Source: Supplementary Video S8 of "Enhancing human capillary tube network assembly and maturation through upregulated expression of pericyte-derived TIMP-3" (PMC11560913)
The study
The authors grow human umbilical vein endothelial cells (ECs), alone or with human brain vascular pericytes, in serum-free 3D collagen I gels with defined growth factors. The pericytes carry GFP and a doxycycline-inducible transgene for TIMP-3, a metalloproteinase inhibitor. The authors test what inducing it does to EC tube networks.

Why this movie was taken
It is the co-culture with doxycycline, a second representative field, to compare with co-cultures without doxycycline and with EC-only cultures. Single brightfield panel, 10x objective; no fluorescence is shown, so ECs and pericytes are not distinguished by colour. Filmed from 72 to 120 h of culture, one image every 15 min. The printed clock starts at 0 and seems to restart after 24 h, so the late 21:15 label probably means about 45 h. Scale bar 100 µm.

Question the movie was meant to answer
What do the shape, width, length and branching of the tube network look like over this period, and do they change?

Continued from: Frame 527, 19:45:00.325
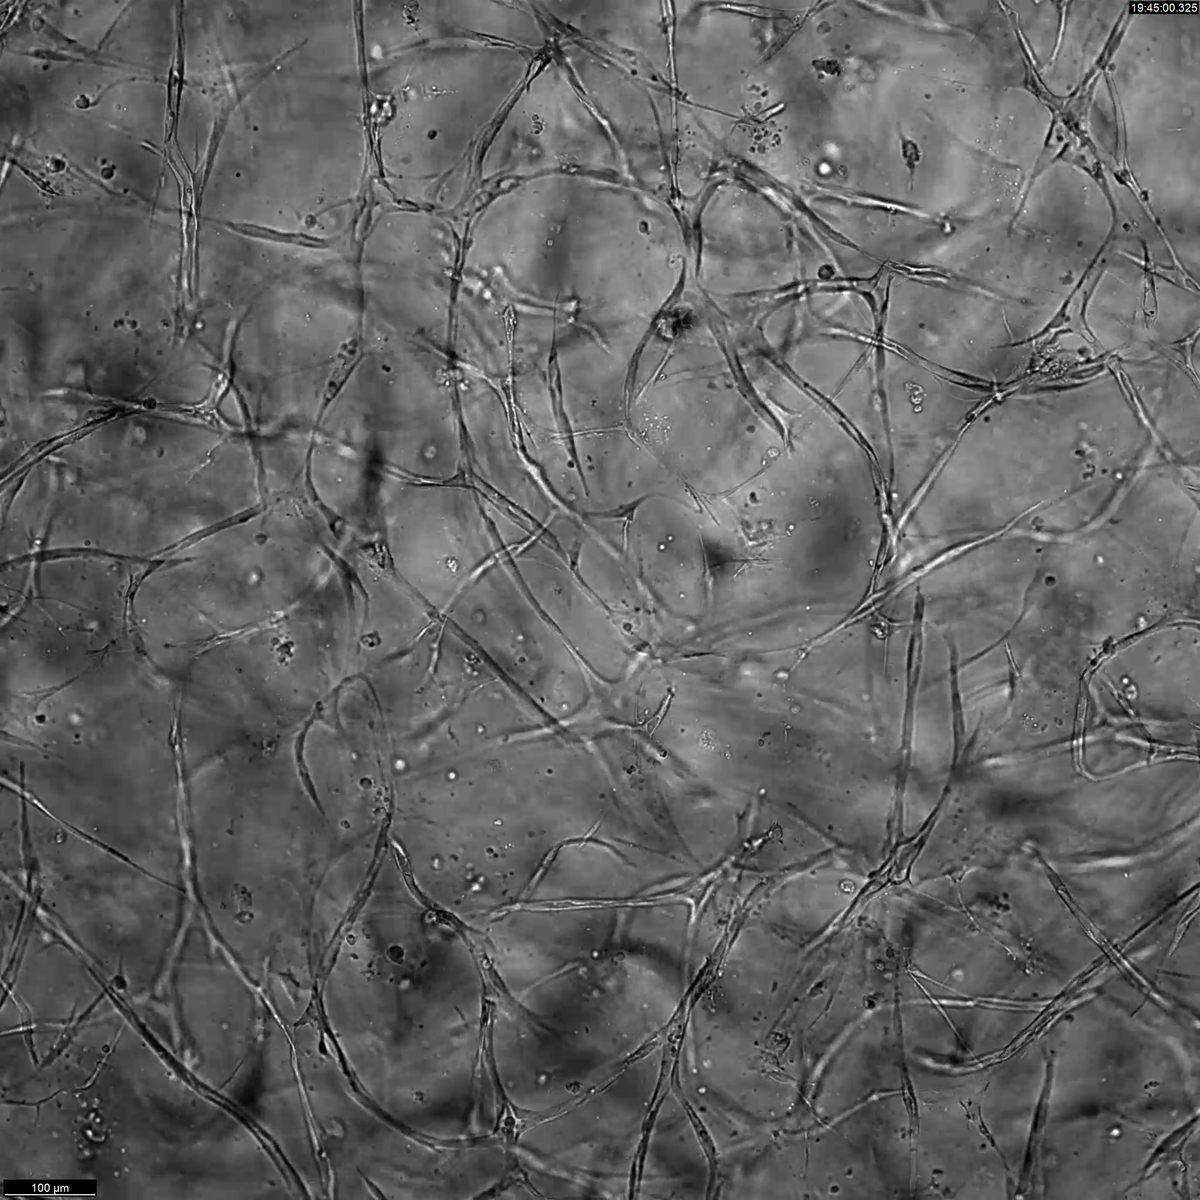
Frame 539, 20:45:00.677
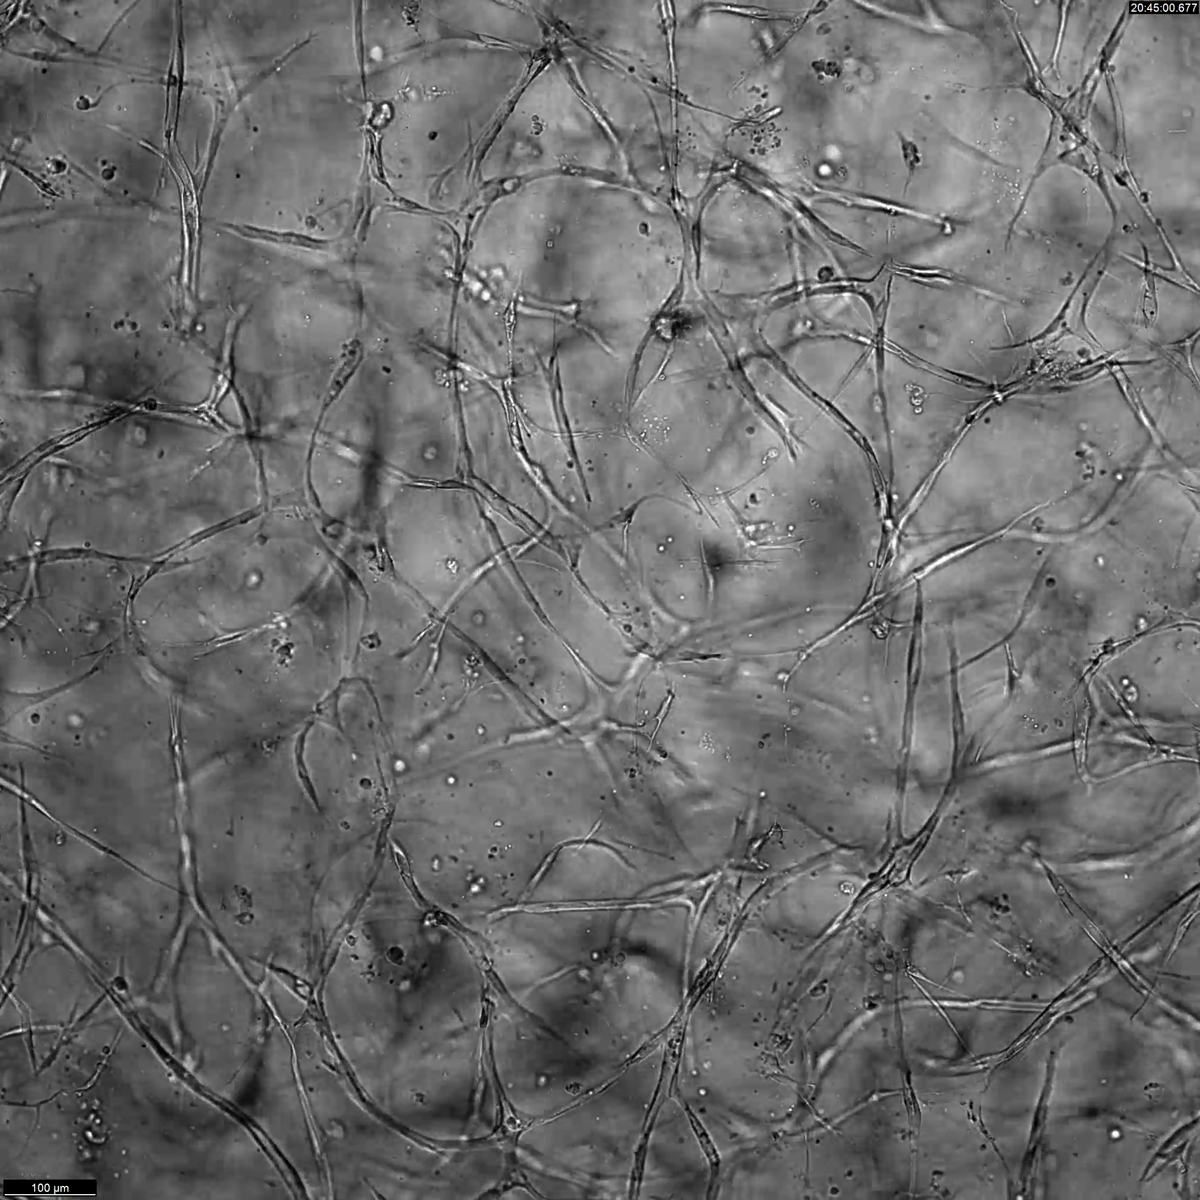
The cells are making one join while releasing others, and trunk width still holds. Left of the central junction, the downward strand that had thinned above the arch now runs into its top again, closing roughly 70 µm. Such quick recovery fits a cell re-entering an existing tunnel more than fresh proteolysis, although refocusing may contribute. Just above, the same cord's upper link thins to a faint thread and its end becomes club-shaped, as expected if adhesion weakens and actomyosin draws the cell body back.

At the right edge, the base of a closed loop opens, leaving one limb ending freely. The forked tube end below the large upper junction advances about 15 µm with longer prongs, so the shortening I noted at 19:45 was transient.

The isolated rounded cell near the upper right stays compact with little tail, so respreading gains no support. Near the end of filming, the network remains narrow and branched but not static; TIMP-3's contribution still needs the comparison cultures.

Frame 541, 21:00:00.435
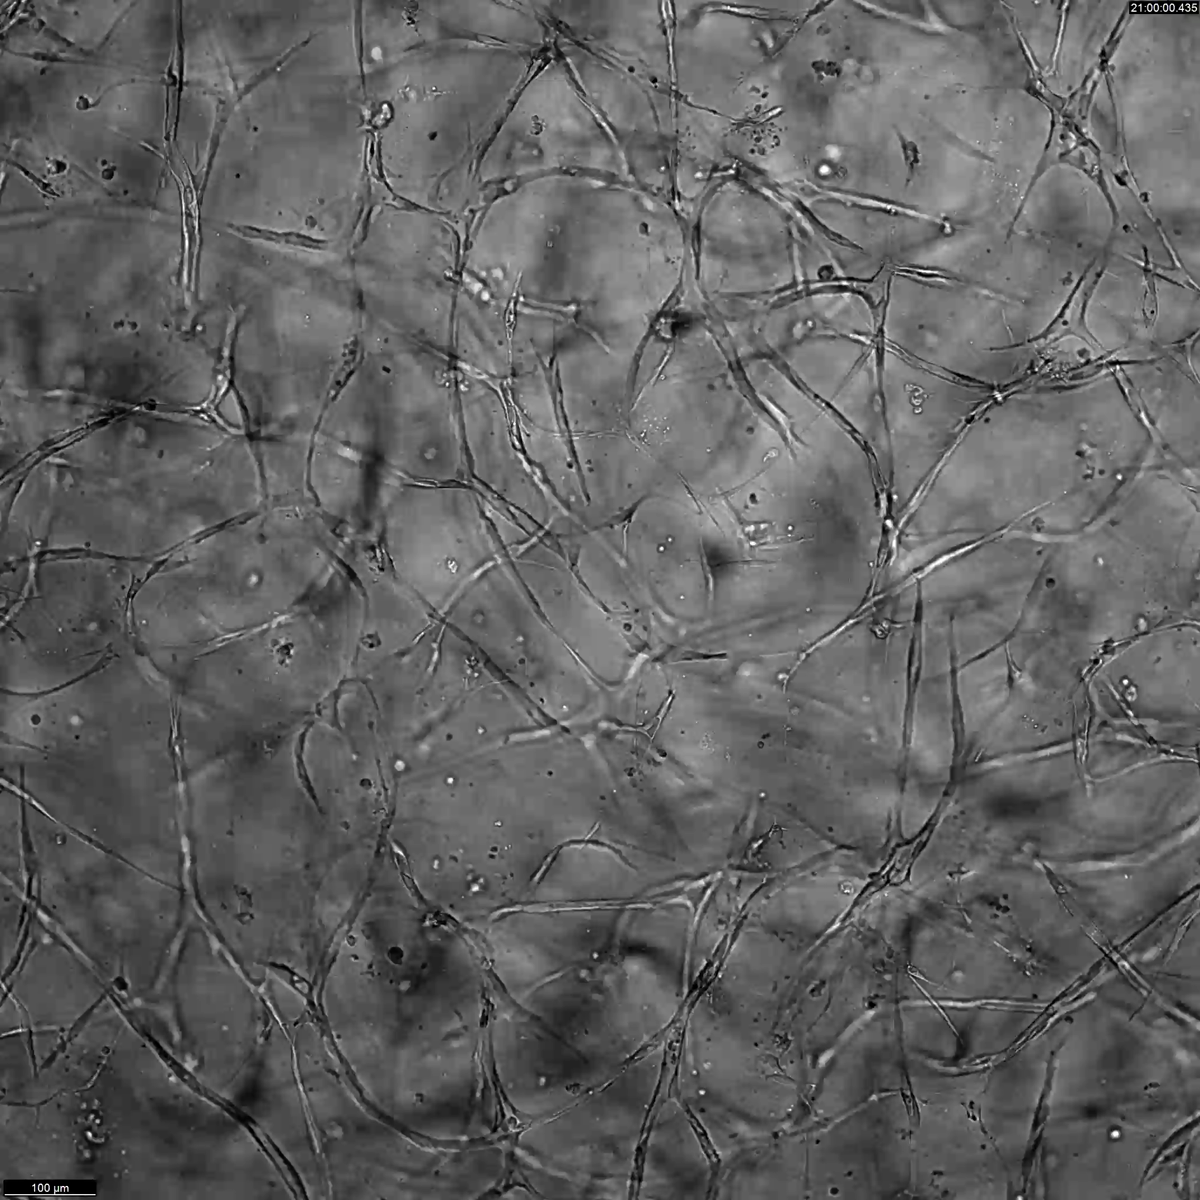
The network is holding its form over these 15 minutes, so cell activity is confined to thin processes rather than trunks. Among the granular material in the open area near the middle of the network, a fine forked process loses much of its visible outer reach, roughly 20-30 µm. That fits retraction into a probing cell, though its thinness makes focus a possible contributor.

The long arcs, their junctions and the forked tube end below the large upper junction stay essentially in place, with no measurable widening. At the right edge, the opened limb remains free, so that separation has lasted at least one more interval. The isolated cell near the upper right again shows a short tail. Because the tail comes and goes, I cannot settle whether the cell is dying or weakly protruding.

Adhesion at established junctions probably resists the tension that moves weaker ends; TIMP-3's role remains untested.

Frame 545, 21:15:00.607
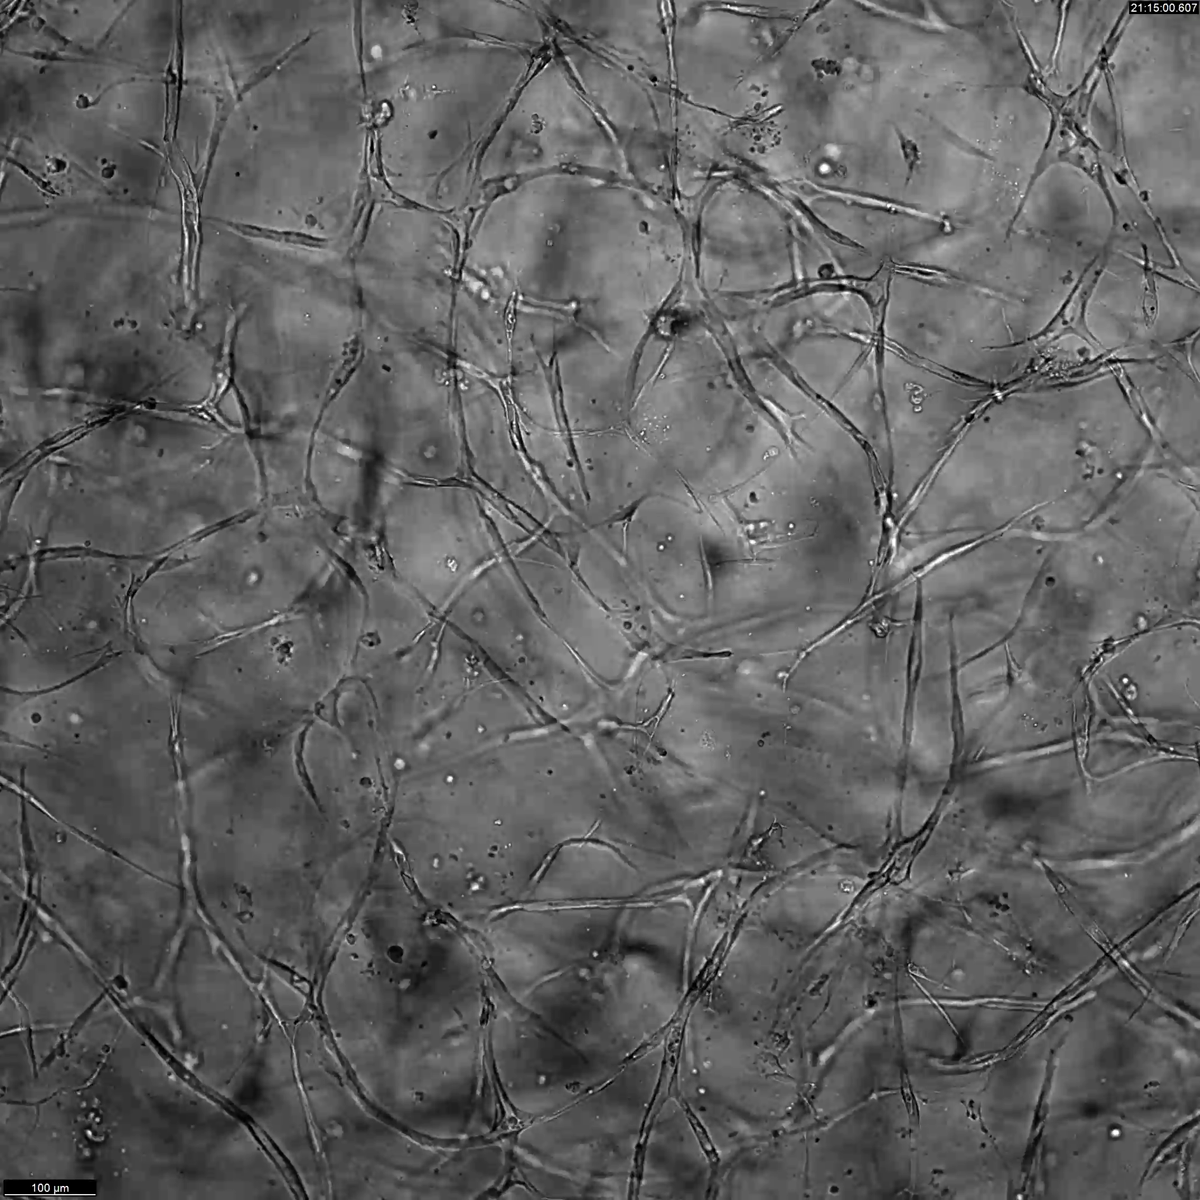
The network is still holding its trunks steady over these 15 minutes while thin processes keep probing. In the open area near the middle, the forked process among the granular material shows a longer, finer reach to its right again, so the retraction I noted at 21:00 was probably transient. The prongs at the forked tube end below the large upper junction splay slightly, as expected of actin-driven probing. At upper left, a spindle-shaped segment now looks more continuous with the tube to its left, but so rapid a join could be refocusing rather than cell advance.

Over the filmed period, tubes stay long, narrow and branched with no general widening, while links repeatedly part and rejoin. ECs or pericytes therefore remain motile, probably reusing collagen tunnels. That pattern is compatible with pericyte TIMP-3 restraining proteolytic widening, but only the comparison cultures can show it.

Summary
Endothelial cells had built a branched network of narrow tubes or cords in collagen by 72 h. In this system they cut tunnels with membrane-type metalloproteinases, while pericytes settle along them and help lay down basement membrane. Over about 45 h, with the clock restarting at 24 h, the cells kept many long arcs but repeatedly rewired the links between them. In the first cycle, the right-hand trunk lost its upper stretch by 08:15, links broke and rejoined from 10:15 to 12:30, and a cell slid out of a branch end, broke free and rounded up by 16:00. In the second cycle, the diagonal trunk had separated from its upper junction by 00:30, a long right-hand tube joined the elbowed trunk by about 08:00, separated strands rejoined by 09:15, and a straight strand reconnected the right-hand trunk by 18:30. From 21:00 to 21:15 the trunks held while fine processes probed. Protrusion, adhesion turnover and actomyosin tension probably drove this, perhaps along old tunnels; in other work ECs move through such tunnels without MT1-MMP [PMC9441561]. Some apparent pruning proved to be temporary withdrawal, and focus shifts mimic some gains and losses.

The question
The movie answers partly. From first frame to last, the tubes are long, slender and branched, roughly 10-20 µm across, with no general widening. One tube is a clear exception: the diagonal trunk grows from about 7 µm at first-cycle 08:15 to about 20 µm by 20:00, then slims to about 13 µm by the end. Individual links lengthen, shorten, break or rejoin by tens of micrometres to about 100 µm, so branching changes in detail while the network persists. A rough estimate of in-focus tube length stays at 22-26 mm per field with no trend. First-cycle 00:00 and 12:30, and second-cycle 00:30, 18:30 and 21:15, show this best. Branch number was not counted, and one focal plane cannot prove lumens or reveal every branch. Whether induced pericyte TIMP-3 causes the narrowness requires the comparison cultures.

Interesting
1. The right-hand trunk disappears between two junctions, and many hours later a straighter strand joins roughly the same sites. Cells may remember routes through tunnels or basement membrane left in the gel. I am moderately sure of the reconnection, less of the mechanism. Collagen reflection imaging with collagen IV or laminin labelling, in z-stacks, would test it.

2. The diagonal tube roughly triples in width while its neighbours do not, shows two edges with a paler core, and then narrows again. A lumen may have opened and partly collapsed after the tube lost its upper junction, or a second cell may have joined and left. I am fairly sure of the width change, not of the cause. A lumen marker with GFP pericytes in z-stacks would tell these apart.

3. A spindle-shaped element left of the centre stays in nearly the same place throughout, beside links that keep changing. It could be a quiescent cell, an isolated tube fragment or a segment connected out of plane. I am fairly sure it persists, but not what it is. GFP with an endothelial marker and z-stacks would identify it.

